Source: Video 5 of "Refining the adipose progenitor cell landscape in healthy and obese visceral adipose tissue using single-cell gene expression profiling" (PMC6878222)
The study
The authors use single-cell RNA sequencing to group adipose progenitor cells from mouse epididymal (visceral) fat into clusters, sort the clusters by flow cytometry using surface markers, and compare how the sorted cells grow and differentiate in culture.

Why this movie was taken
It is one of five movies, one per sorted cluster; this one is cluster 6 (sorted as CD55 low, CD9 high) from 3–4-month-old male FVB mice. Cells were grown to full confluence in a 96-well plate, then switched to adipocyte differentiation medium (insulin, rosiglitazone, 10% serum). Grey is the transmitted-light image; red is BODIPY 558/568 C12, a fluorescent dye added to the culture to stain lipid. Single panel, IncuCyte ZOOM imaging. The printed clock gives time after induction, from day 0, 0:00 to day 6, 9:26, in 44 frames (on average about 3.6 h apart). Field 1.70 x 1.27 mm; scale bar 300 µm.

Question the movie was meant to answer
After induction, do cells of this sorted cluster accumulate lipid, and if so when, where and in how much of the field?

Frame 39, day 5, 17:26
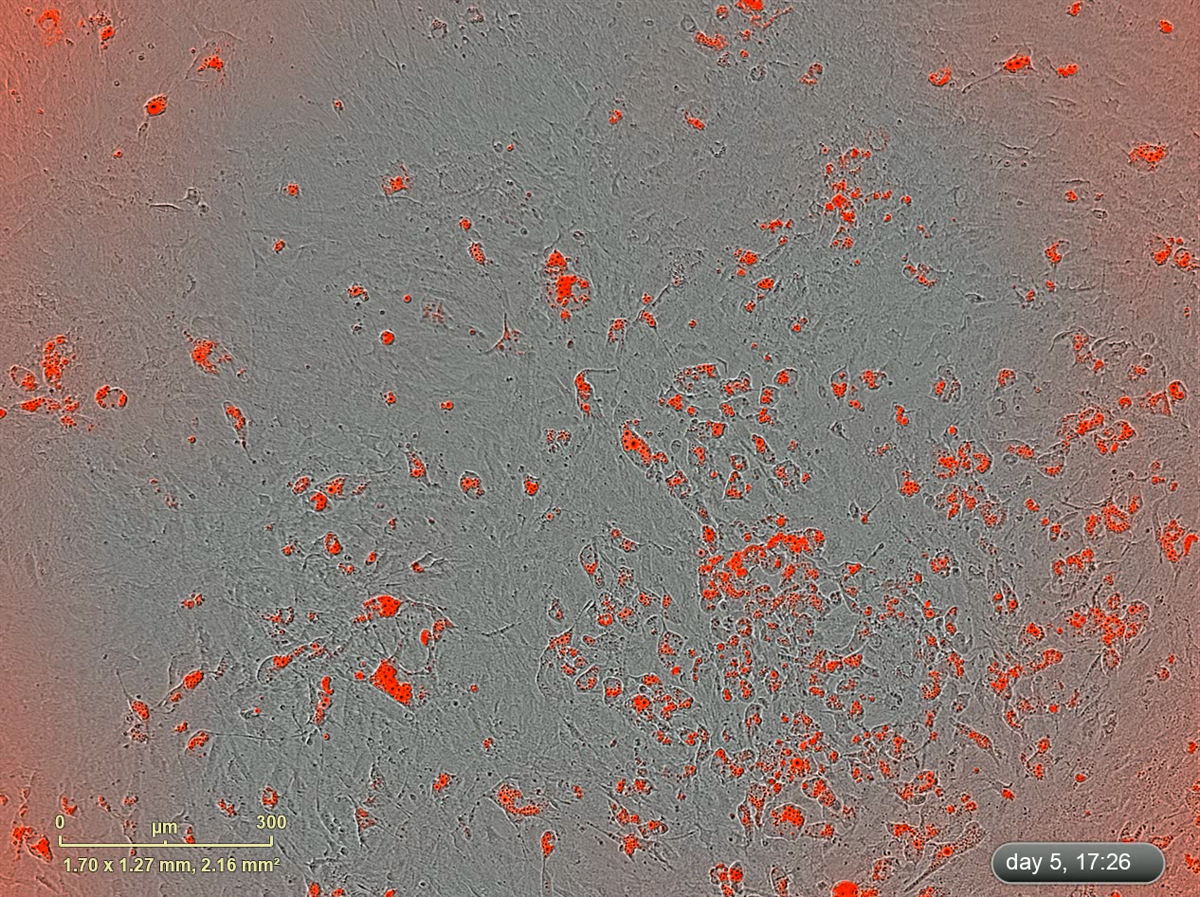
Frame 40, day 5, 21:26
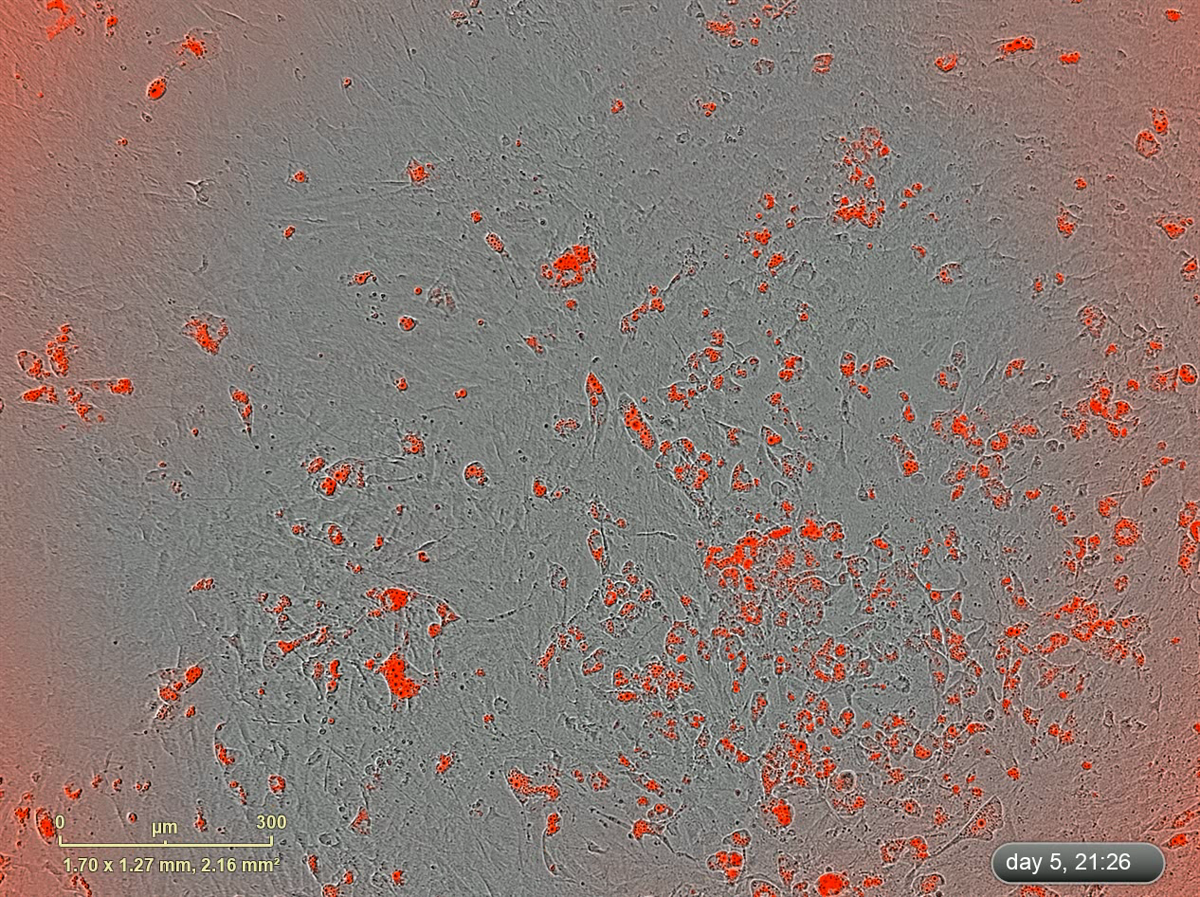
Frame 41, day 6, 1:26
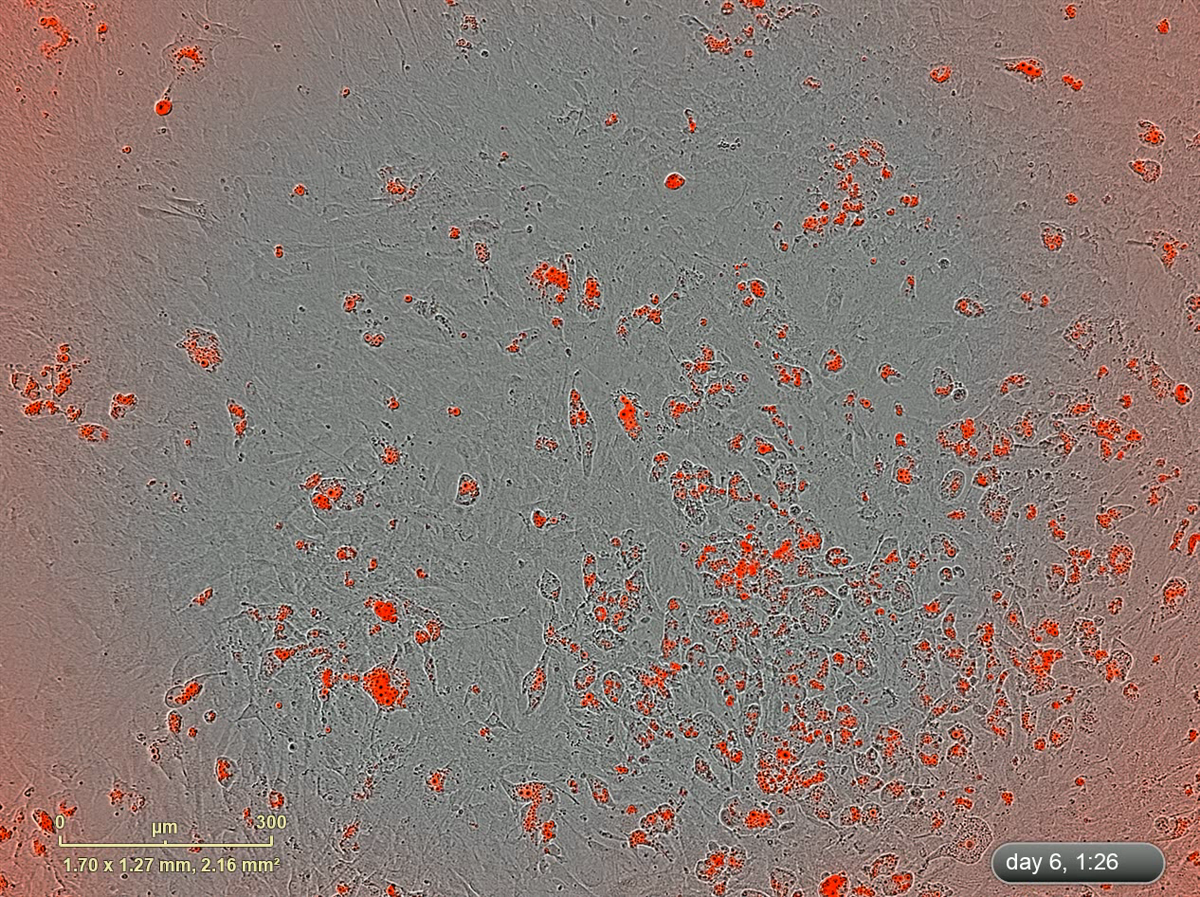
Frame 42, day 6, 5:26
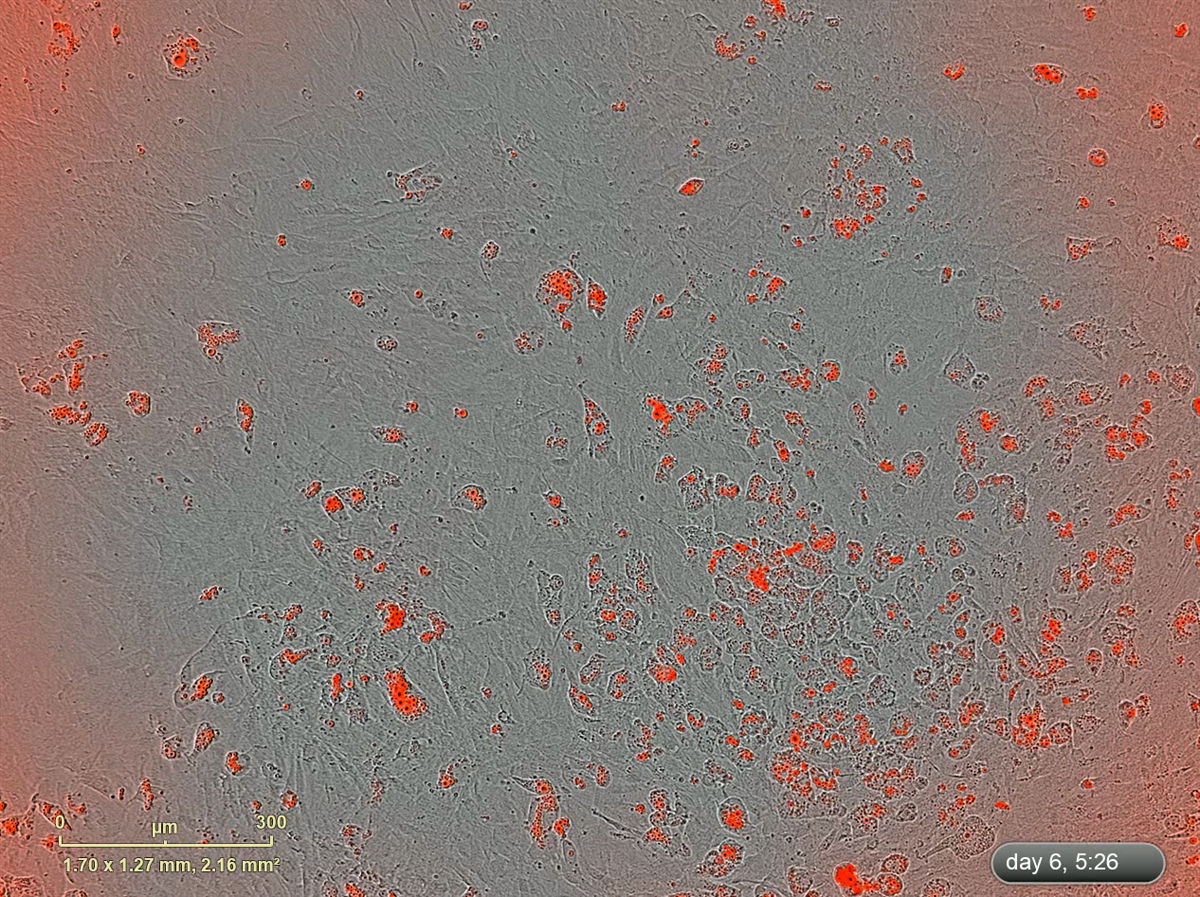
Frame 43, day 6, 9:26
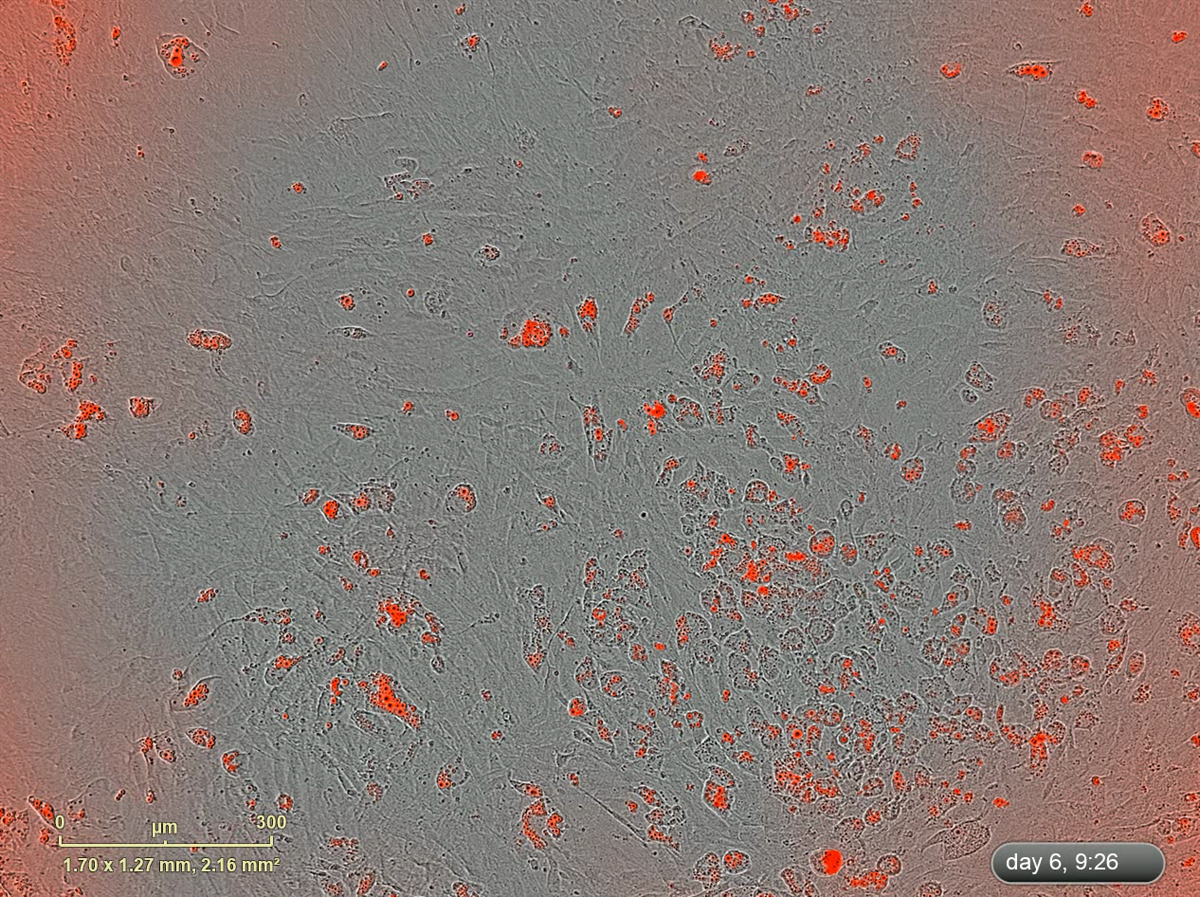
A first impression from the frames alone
Late BODIPY loss differs sharply between neighbouring granule-filled cells. Seen in frames: by day 5, 21:26 to day 6, 9:26, many broad cells packed with dark granules show little BODIPY, while cells close by remain strongly marked. Notes report the granule-filled area barely falls and other wells also dim. Inference: shared dye depletion or imaging may set the general decline, but it does not easily explain neighbour differences. These could reflect differing fatty acid uptake, dilution of labelled lipid by lipid made from glucose, turnover of labelled lipid, cell thickness, or a display threshold that hides modest signal.

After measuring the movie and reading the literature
Two broad fat cells lost dye; neighbours didn't
In 12 hours late in the movie, two tracked fat cells full of dark granules lost 67-83% of their fluorescent fatty-acid label while three bright objects roughly 50-120 µm away lost 0-13%; red also fell clearly across the field in three of the five wells.

The test that would generalise this finding came out against it: across the field, contrast between neighbouring granular patches hardly changed while the dye faded (0.34 to 0.37), and 29% of patches already had almost no red beforehand. What survives is a narrower result.

Fat-cell precursors here store a fluorescent fatty acid in droplets. By day 6, broad cells crowded with dark granules lie among strongly red compact bodies. I followed five objects by hand for the last 12 hours. Both broad cells lost most of their red, keeping 33% and 17%; all three bright objects kept 87-100%. They were chosen by eye. The central broad cell sits on a clipped background among other red cells, and one bright object is at the display ceiling, so the cleanest comparison is one isolated broad cell with two compact objects about 50-85 µm away. Those objects vary by up to 25% between frames. Automatic matching of 11-20 mostly stable objects per interval gives a tight loss totalling about 26%, so the retainers I chose hold more than usual.

Sharpness and the background ring did not fall, and objects in the same picture behaved differently, so focus, rescaling or bleaching across the field is unlikely. Defocus of a single droplet is not excluded. The isolated cell's droplet had begun fading an interval before the general fall.

Whole-field red fell to 0.64 here, 0.62 in cluster 2 and 0.74 in cluster 1, but only 0.89 in cluster 4 and not at all in cluster 5: three of five wells clearly. Matching stage jumps suggest one plate with inductions about 26.5 hours apart. The fall then starts at about the same wall-clock time rather than the same culture age, though among earlier-induced wells only cluster 1 shows it. An earlier dip is shared by four of five wells. A medium or dye change would fit; none is documented in the passages read.

My best reading, about 45%, is that after such an event broad lipid-building cells lost stored label faster than some compact, perhaps inert, bodies. Dilution by unlabelled lipid and dispersal below the display floor remain serious rivals. Export, breakdown and cell death are untested, as is whether the granules are neutral lipid.

The paper does not report this; Figure 5 uses cells fixed and re-stained at day 10. Uneven lipid gain and loss among cultured adipocytes is known, as is cell-to-cell variability of label. New is only this small case in primary cells. Blinded tracking on raw images, fresh dye, a neutral-lipid counterstain and a viability dye would decide.

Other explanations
1. Dilution by unlabelled lipid (synthesis or serum), about 20% as main cause. For: granules multiply as red fades. Against: dilution alone should keep integrated red, which fell in 2 of 2 broad cells.
2. Flattening and dispersal below the display floor or into background, about 20%. For: cells spread and the centre is clipped. Against: the isolated cell is above the floor; but it is only one cell.
3. Droplet moving out of focus within a thick cell: not excluded for single droplets; field sharpness is constant.
4. Gain, display scaling or bleaching, about 5%: neighbours in the same frame keep 87-100%, ring does not fall.
5. Near-uniform loss plus selection of extreme objects, about 10%: supported by the tight automatic ratios and flat neighbour contrast; opposed by 0.17-0.33 against about 1.
6. Long-standing difference in uptake: fits the contrast already present before frame 40, not the drop.

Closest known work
Nearest opened: PMC9450899 (passages). Real-time imaging of cultured adipocytes: highly heterogeneous size increase; some small droplets shrink while others grow, attributed to basal lipolysis. Same: uneven gain and loss within one culture. What is left as new: the fall of a fluorescent fatty-acid label in 2 granule-filled primary mouse cells while 3 nearby bright objects kept it.
PMC10939124 (opened, passages): isotope imaging in 3T3-L1 and Huh-7; significant cell-to-cell variability and limited within-cell variability of label ratios. Differs: no late loss followed in the same cell.
PMC4808761 (opened, passages): CD36 and lipid-dye subpopulations by flow cytometry; no live turnover.
PMC4359155 (abstract only): insulin-dependent C12 uptake, not loss.
PMC4849650 (abstract only): BODIPY-C12 storage restricted to some placental cells.

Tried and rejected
The first granule-window detector swung with phase contrast and favoured red areas (18-121 windows late on); replaced by a fixed 250 patches. Automatic tracking is biased to shape-stable objects and too sparse late in V2 and V3. Size-matched dark dots: the smallest class drops 34 > 21 in the main movie and 29 > 16 in V2, only 33 > 31 in V3; larger dots stay redder but are few, so a droplet-size contribution to the neighbour contrast is not excluded. Frame-to-frame registration correlations are low, two V3 registrations failed, and only agreement of shifts across wells is used. Field-wide increase in neighbour contrast: looked for, not found. Missing tests: raw fluorescence per cell, blinded tracking of many broad cells, tracking in other wells.

